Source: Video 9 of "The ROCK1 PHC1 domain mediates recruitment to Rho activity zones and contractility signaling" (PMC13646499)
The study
The authors use TIRF microscopy, which shows signal at or near the plasma membrane, in adherent human U2OS cells to ask how ROCK1, an effector of the small GTPase Rho, is coupled to Rho activity and to myosin II, and what its C-terminal PHC1 domain does.

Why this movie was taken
A focused 405 nm pulse uncages a chemical dimerizer to target a ROCK1 construct to a small membrane region. Four panels, one cell each: A, full-length ROCK1; B, CA-ROCK1 (kinase domain plus a short coiled-coil region); C, ROCK1ΔPHC1 (PHC1 deleted); D, ROCK1 mutCPH (four point mutations in PHC1). In each, left is the mTurquoise2-tagged ROCK1 construct and right is mCherry-myosin IIa, both greyscale. Six frames per min; scale bars 10 µm. The caption puts the pulse at time 0. Clocks in A, C and D start at -02:00; B starts at 00:00 and ends at 08:00, so its pulse time on that clock is uncertain. The target spot is not marked.

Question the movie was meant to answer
After each construct is targeted locally, does the myosin IIa signal change, where and when, and does this differ between constructs?

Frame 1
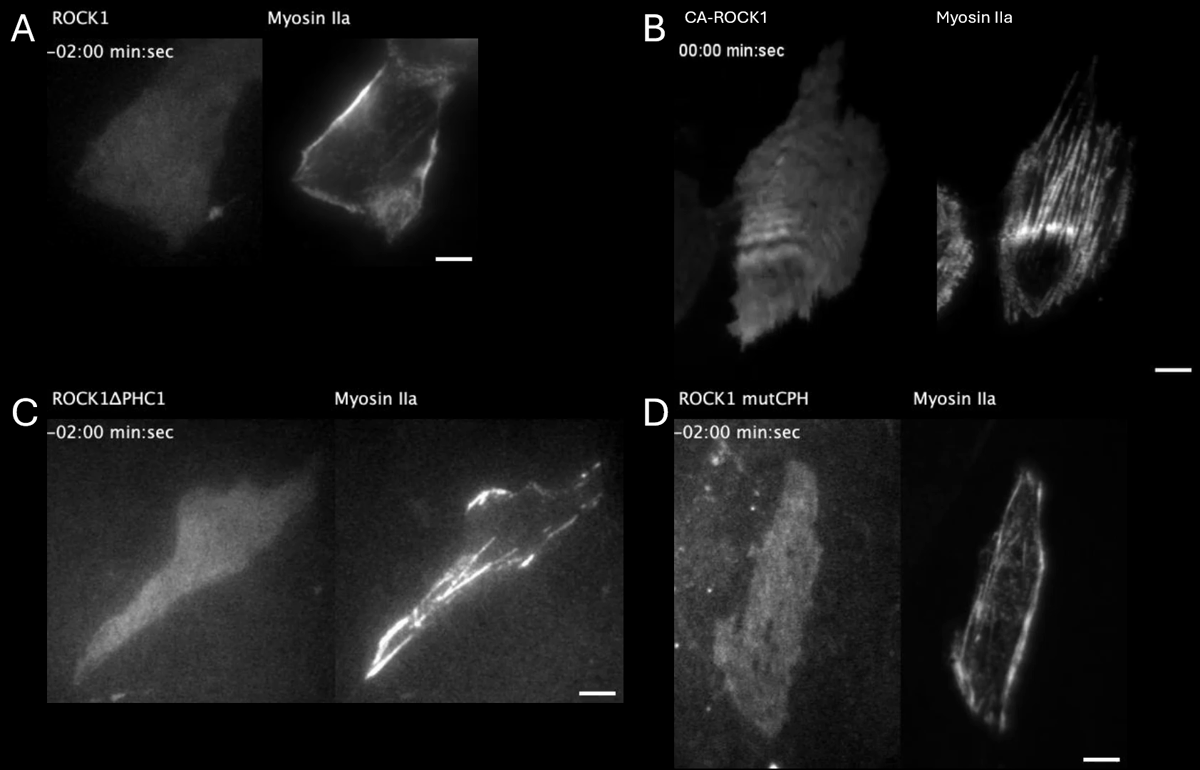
ROCK1 is a kinase that turns Rho activity into contraction. From other work, it phosphorylates myosin light chain and inhibits the phosphatase that reverses this, so myosin IIa assembles into bipolar filaments that pull on actin. The C-terminal region, including PHC1, is thought to help control the kinase's activity or location. Here light-released dimerizer will bring each construct to a small patch of membrane, bypassing normal recruitment. This asks whether having ROCK1 there is enough to build up myosin, or whether PHC1 or freedom from C-terminal control also matters.

Before the pulse, full-length ROCK1, ROCK1ΔPHC1 and mutCPH are spread evenly over the cell's adherent face with no focused patch, as expected for a mostly cytosolic, unrecruited pool. Myosin IIa in these cells is already in contractile bundles, mainly along the edges, with a meshwork in one corner of the full-length cell and thick fibres in the narrow end of the ΔPHC1 cell.

The CA-ROCK1 cell differs: dense, striated, roughly parallel myosin fibres fill it, with a bright band crossing near one end, and the kinase signal shows transverse ridges. Unregulated kinase activity probably raises baseline contractility, and the ridges may be buckled membrane. Whether this frame precedes its pulse is unclear.

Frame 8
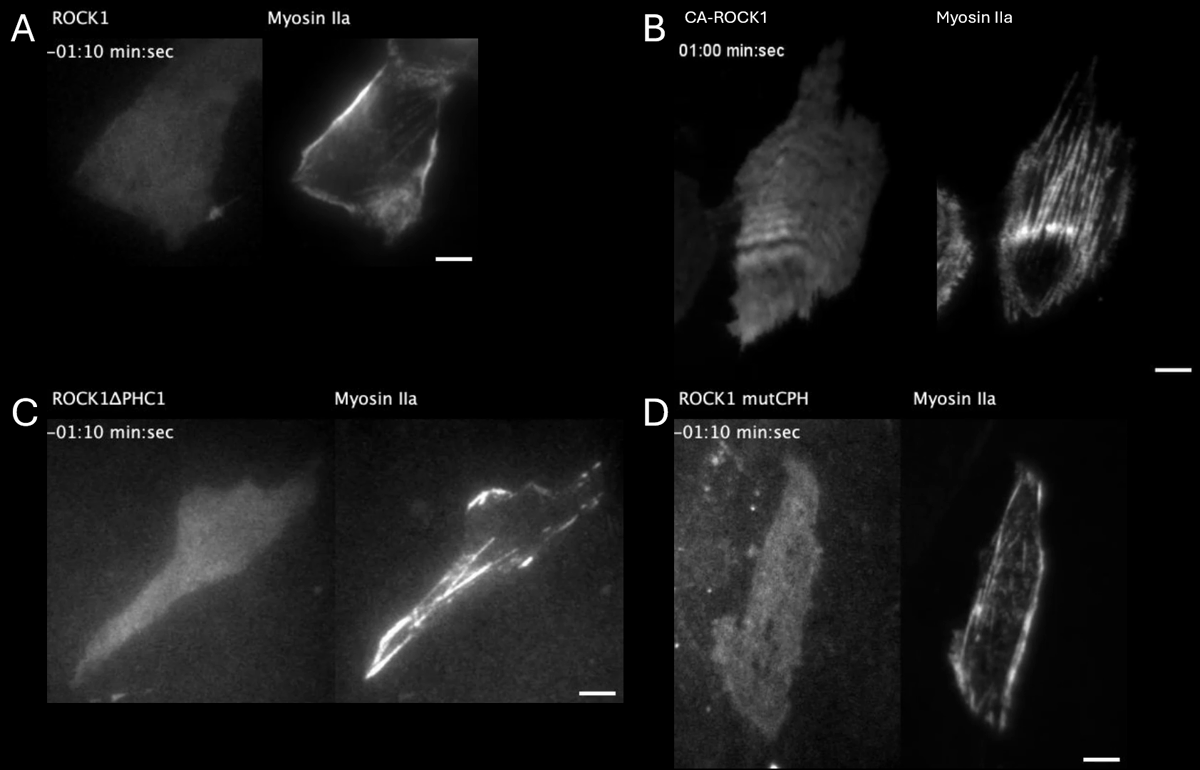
The three cells that are still before their pulse are at a contractile steady state. ROCK1, ROCK1ΔPHC1 and mutCPH stay diffuse with no focal patch, and the main myosin IIa bundles keep their places. This is the baseline against which a local response must stand out.

Steady does not mean static. In the mutCPH cell, the narrow tip changes outline slightly and small myosin foci inside the cell and along one edge shift and vary in brightness, while the long edge bundles persist. This is probably ordinary filament assembly, disassembly and flow, so small flickers after the pulse should not count as a response.

The CA-ROCK1 cell also holds its fibres, crossing band and ridges through its first minute, with no new kinase patch. In other dimerizer experiments recruitment usually appears within tens of seconds, so its pulse has probably not yet occurred, though a weak patch could be hidden by the bright, uneven kinase signal.

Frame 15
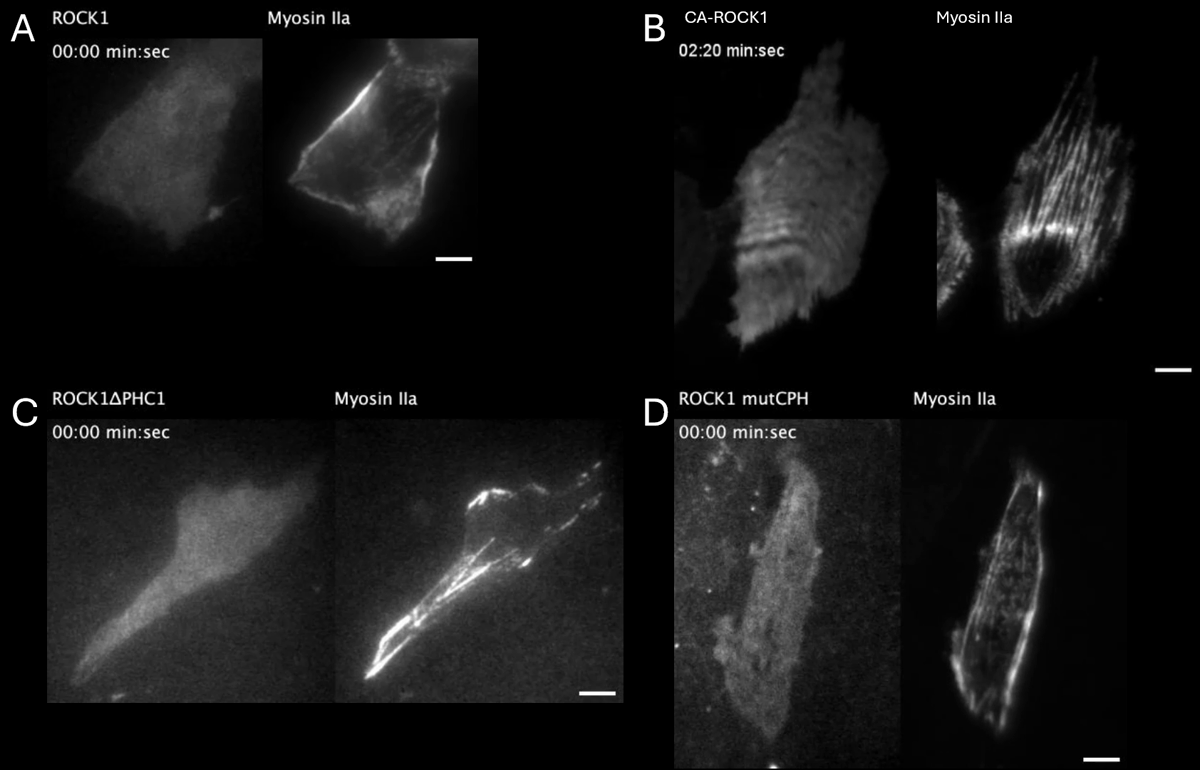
Kinase capture at the membrane is just beginning as the three cells on the common clock reach time 0. Full-length ROCK1 rises by about a quarter across the upper cell, and mutCPH brightens by about a sixth just behind the narrow tip, both above their earlier flicker. ΔPHC1 shows at most a faint rise over its broad cell body. Myosin IIa is still at baseline in all three, as expected if recruited kinase must first phosphorylate light chains and filaments must then assemble.

The mutCPH cell keeps remodelling before its pulse: interior myosin foci rearrange, and a thin membrane extension creeps out beyond the tip. The overall myosin level where its kinase is arriving nevertheless stays nearly flat, so a large rise there would stand out.

In the CA-ROCK1 cell, myosin IIa at one spot about 2.4 µm wide beside the edge loses some 70% of its signal between 01:50 and 02:10, in a single frame. That is too abrupt and too sharply bounded for ordinary turnover. It is probably mCherry bleached by the pulse, which would place the pulse between those times. By 02:20 CA-ROCK1 is already gathering at this spot, while the fibres, crossing band and ridges hold.

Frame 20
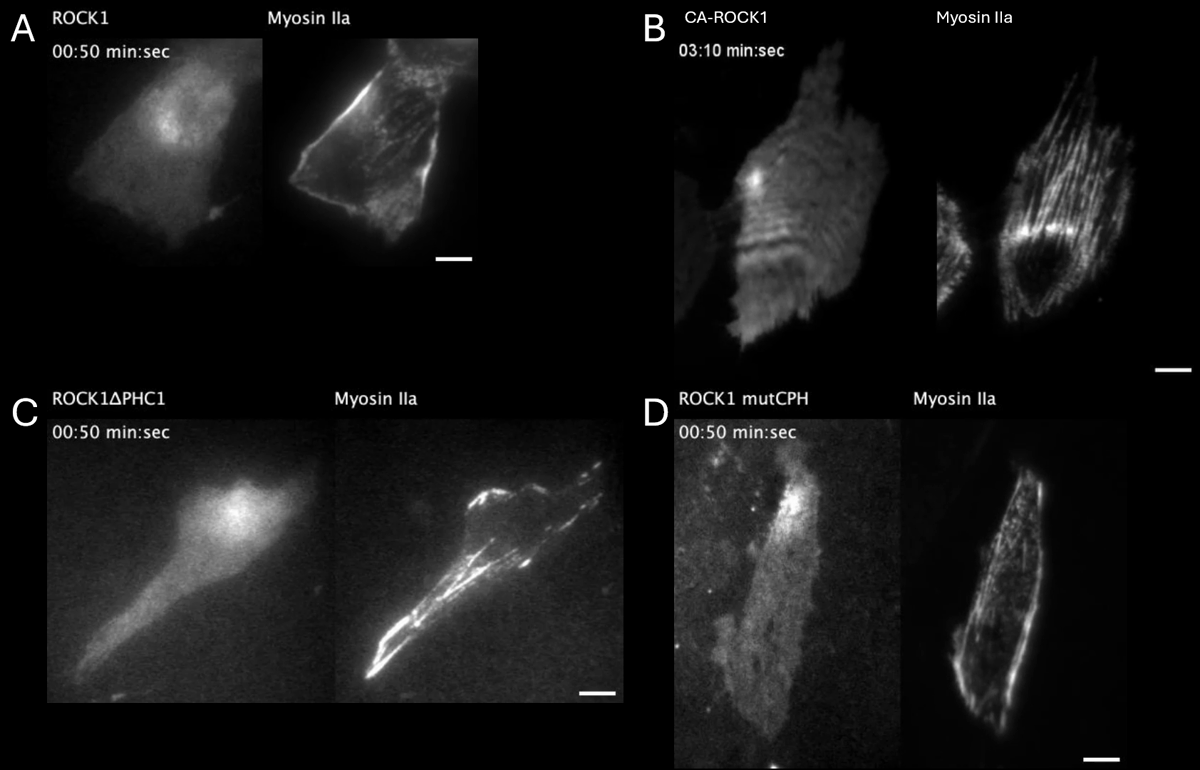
All four kinases are now being captured at the membrane, so any difference in myosin must arise after recruitment. Full-length ROCK1 builds up in the upper cell, ΔPHC1 in the broad cell body, and mutCPH just behind the narrow tip, all still growing. Their soft halos probably reflect spread of dimerizer or of the recruited protein. CA-ROCK1 makes a smaller, sharper patch beside one edge, centred on the spot that lost myosin signal at its probable pulse.

Myosin IIa now responds in two of the cells. Under full-length ROCK1 it has risen by about 40% since time 0, as short filaments become distinct beneath the patch, and a meshwork in the upper corner under the kinase halo brightens by about half. Under mutCPH, myosin begins to rise at about 00:30 to 00:40 and is already some 45% up, as a denser mesh beneath the kinase. That exceeds anything this zone did before the pulse. Both fit light-chain phosphorylation driving filament assembly, with the mutCPH response starting slightly later.

ΔPHC1 more than doubles over a myosin-poor region, yet no new filaments appear there. CA-ROCK1's fibres also hold, with no local gain.

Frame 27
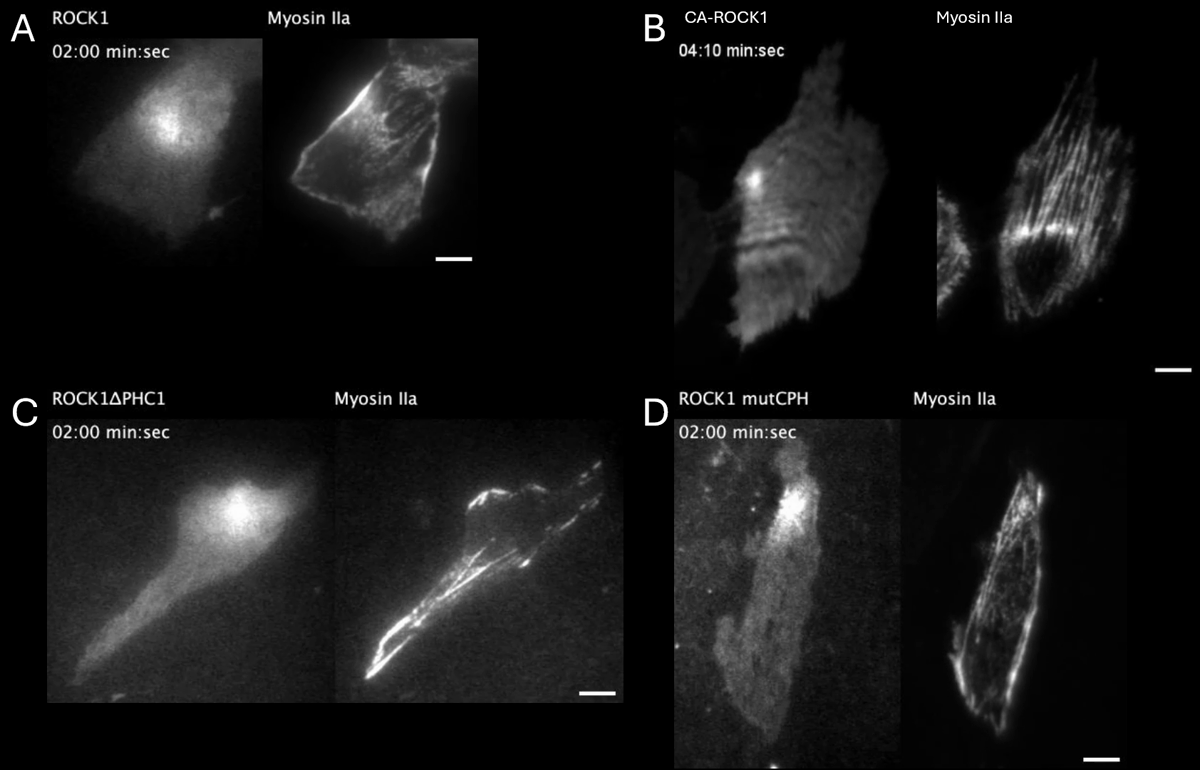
Full-length ROCK1 and mutCPH are both turning recruitment into contractile structure. In the full-length cell the patch keeps brightening, and the short myosin IIa filaments beneath it thicken into a dense cluster at more than twice the baseline signal, with nearby fibres bending toward it. In the mutCPH cell, myosin beneath the kinase climbs as steeply, to almost three times baseline, as foci and short filaments fill the narrow end. This lag behind kinase capture fits light-chain phosphorylation followed by filament assembly, and related U2OS experiments also found myosin recruitment taking minutes after a GEF was targeted to the membrane [PMC7710677]. The bent fibres suggest that new filaments also pull neighbouring actin inward.

ROCK1ΔPHC1 accumulates a little further, yet the membrane beneath it stays poor in myosin and the thick fibres hold. Recruitment alone is therefore not enough in this cell, although sparse local actomyosin could also limit a response.

CA-ROCK1 keeps its compact patch, with only slight refilling of the dark spot. Its short construct may not reach myosin from the membrane: ROCK2 with a shortened coiled coil stays active in vitro but does not support stress fibres [PMC4686654]. Its myosin may instead already be near maximally activated.

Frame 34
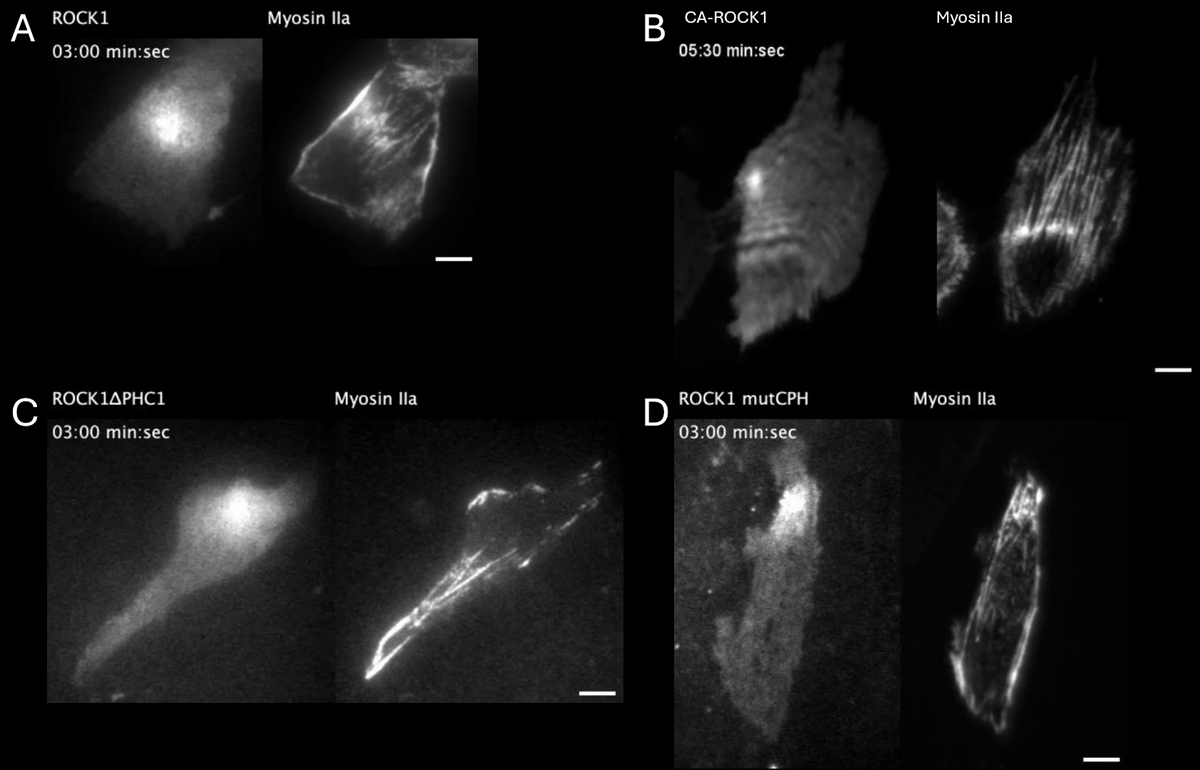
Full-length ROCK1 and mutCPH are still building contractile structure. Between 02:00 and 03:00 the full-length patch rises by about another tenth and widens, while the myosin IIa cluster beneath it gains about a quarter and short filaments extend across the space that the bent fibres enclosed. Continued phosphorylation favouring filament assembly could explain this; contractile flow could also be carrying filaments in, and the frames cannot separate the two.

In the mutCPH cell, kinase has almost levelled off but myosin gains more than a third within the minute, reaching about four times baseline. Its filaments condense into bright foci and thick strands, and the centre of the new myosin shifts toward the tip by 1 to 2 µm, suggesting that contraction gathers it there. A lobed protrusion also spreads from one side of this cell, just behind the kinase-rich zone.

ROCK1ΔPHC1 holds a strong, broad patch for the same minute, but the membrane beneath it stays myosin-poor. A merely delayed response is becoming less likely. CA-ROCK1 also keeps its compact patch with no gain beyond slow refilling of the dark spot, almost three and a half minutes after its probable pulse.

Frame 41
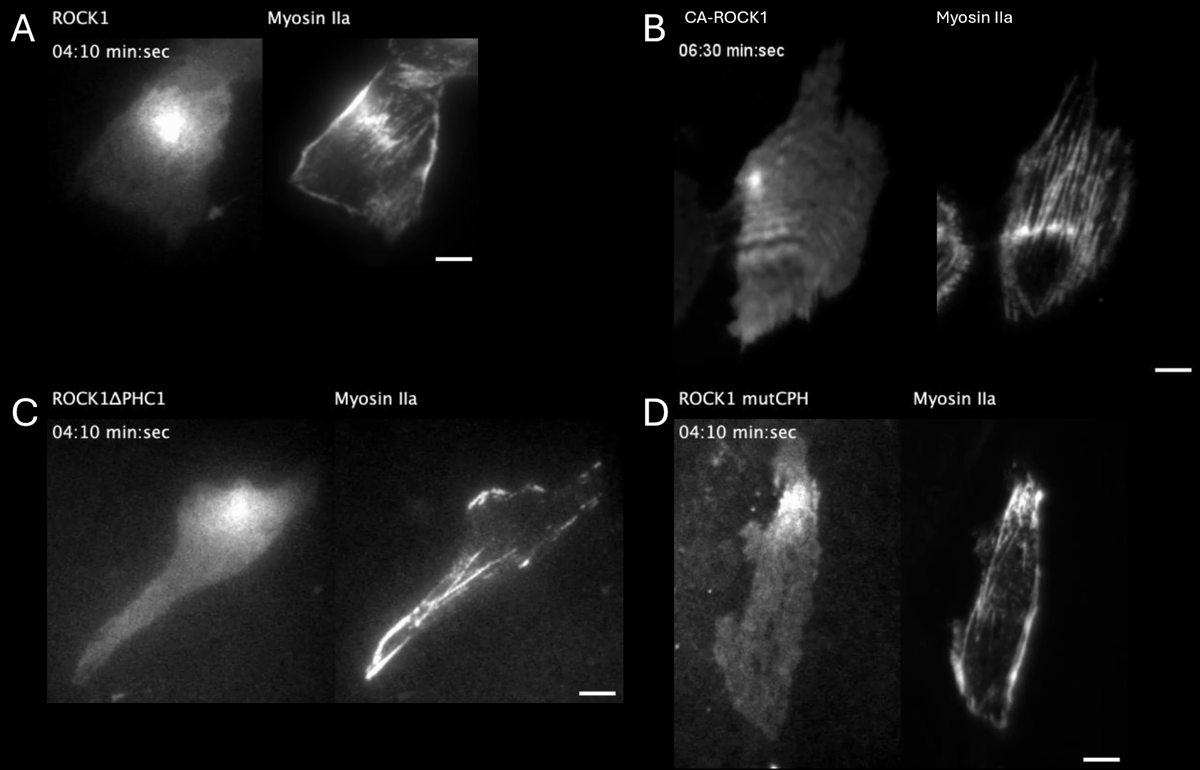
Full-length ROCK1 continues to add myosin, but more slowly. Its patch rises only slightly, while the myosin IIa cluster beneath it gains about another seventh and brightens over much the same footprint, gradually rather than in a burst. Sustained light-chain phosphorylation probably keeps filaments assembled and adds more, while their pulling on shared actin could align them. Meanwhile the meshwork in the far lower corner dims. The cell outline barely moves, so any contraction stays internal and local.

In the mutCPH cell, myosin levels off at about four times baseline from around 03:40. The bright foci and strands persist at the narrow end while the kinase patch dims slightly at its centre and spreads at its margin. Assembly there may now be balanced by filament turnover, or the local supply of myosin and actin may be used up.

ROCK1ΔPHC1's patch dims slightly, perhaps through spread of the recruited protein or bleaching. The membrane under it remains myosin-poor more than four minutes after the pulse, which makes a slow response still less likely. CA-ROCK1 keeps its small patch, and its fibres and crossing band hold.

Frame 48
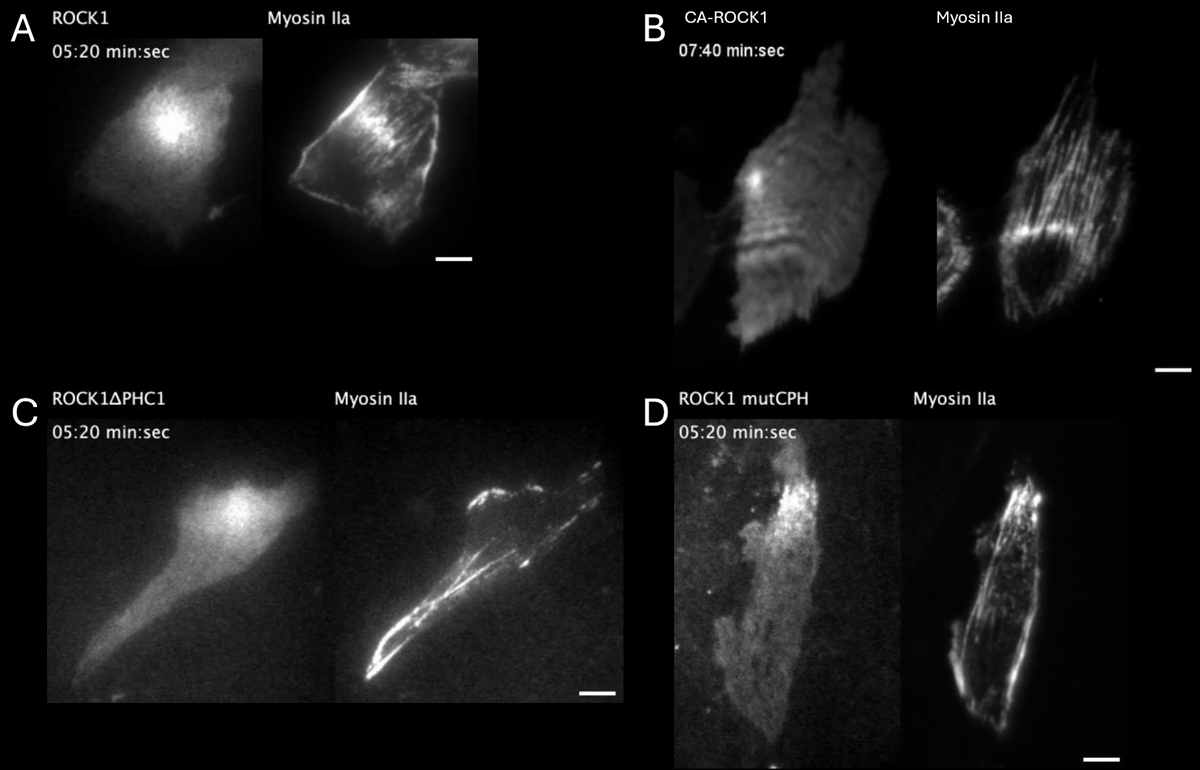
Full-length ROCK1 is now largely maintaining its contractile site, with only a few per cent more myosin gained over the minute. Its patch stays nearly steady, and the myosin IIa cluster beneath it remains the brightest interior structure, made of short, roughly aligned filaments. Assembly and pulling may be approaching balance with filament turnover and with resistance from the surrounding actin and edge bundles, which hold the cell's outline. The persistence suggests sustained activation rather than a brief pulse of contraction.

The mutCPH cell maintains its site too. Myosin at the narrow end dips slightly at about 04:40 and returns to about four times baseline by 05:20, as thick strands along both edges and foci between them, while kinase stays in place and slightly dimmer. The fluctuation is small against the gain, so it probably reflects turnover within a lasting structure.

ROCK1ΔPHC1's patch holds nearly steady, and the membrane beneath it stays myosin-poor past five minutes. CA-ROCK1 keeps its compact patch, and its fibres and crossing band show no local gain.

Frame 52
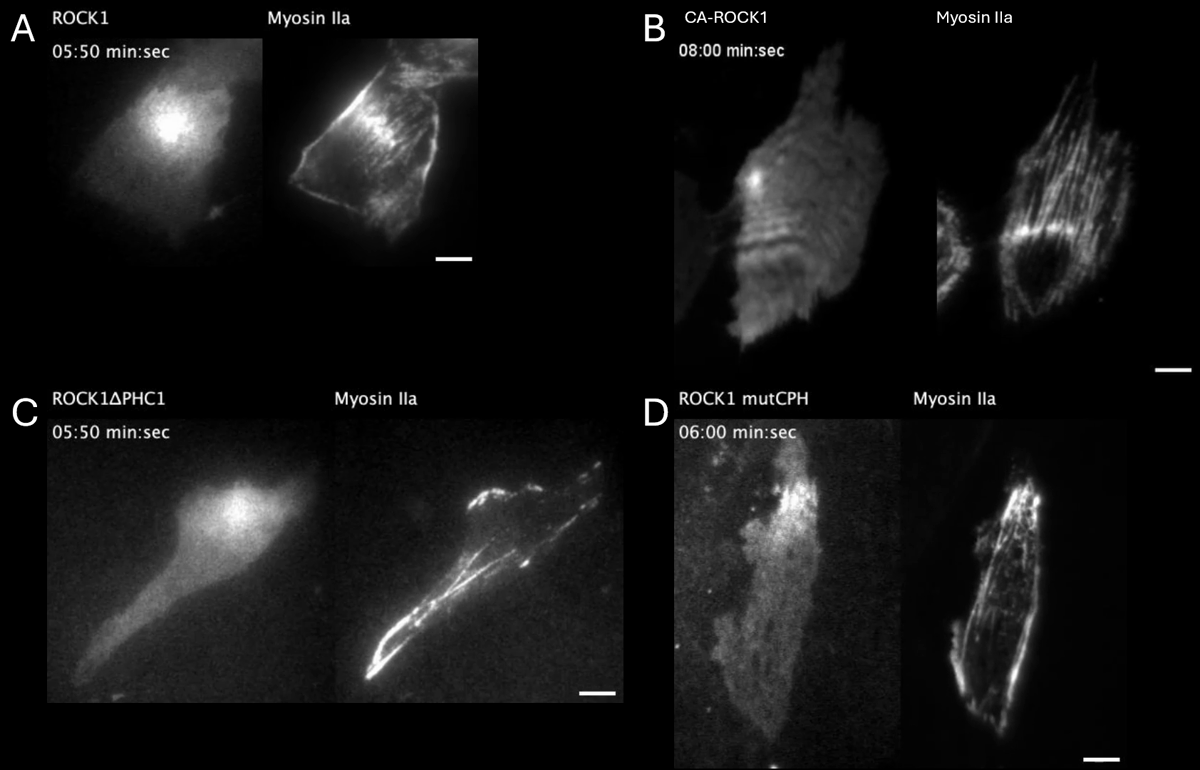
Full-length ROCK1 and mutCPH both hold their contractile sites to the end. In the full-length cell the kinase patch and the short myosin IIa filaments beneath it persist almost unchanged, at about 3.6 times the baseline signal. In the mutCPH cell, strands and foci at the narrow end stay at about four times baseline, and only minor remodelling continues just behind them, where sparse puncta give way to slightly brighter strands. ROCK1ΔPHC1 remains recruited over myosin-poor membrane, and CA-ROCK1 ends at 08:00 with its compact patch and no local myosin gain beyond partial refilling of the dark spot.

Together, these cells suggest that the point mutations in PHC1 do not prevent ROCK1 from building up myosin once it is held at the membrane. In a companion movie from the study, the same mutations stop isolated PHC1 from gathering where an active RhoGEF is targeted, so the mutated surface may matter for getting ROCK1 to the membrane more than for its output there. The failures of ΔPHC1 and CA-ROCK1 suggest that the rest of PHC1 or the long coiled coil helps the kinase reach its substrate. One cell per construct, with different starting networks, cannot prove it.

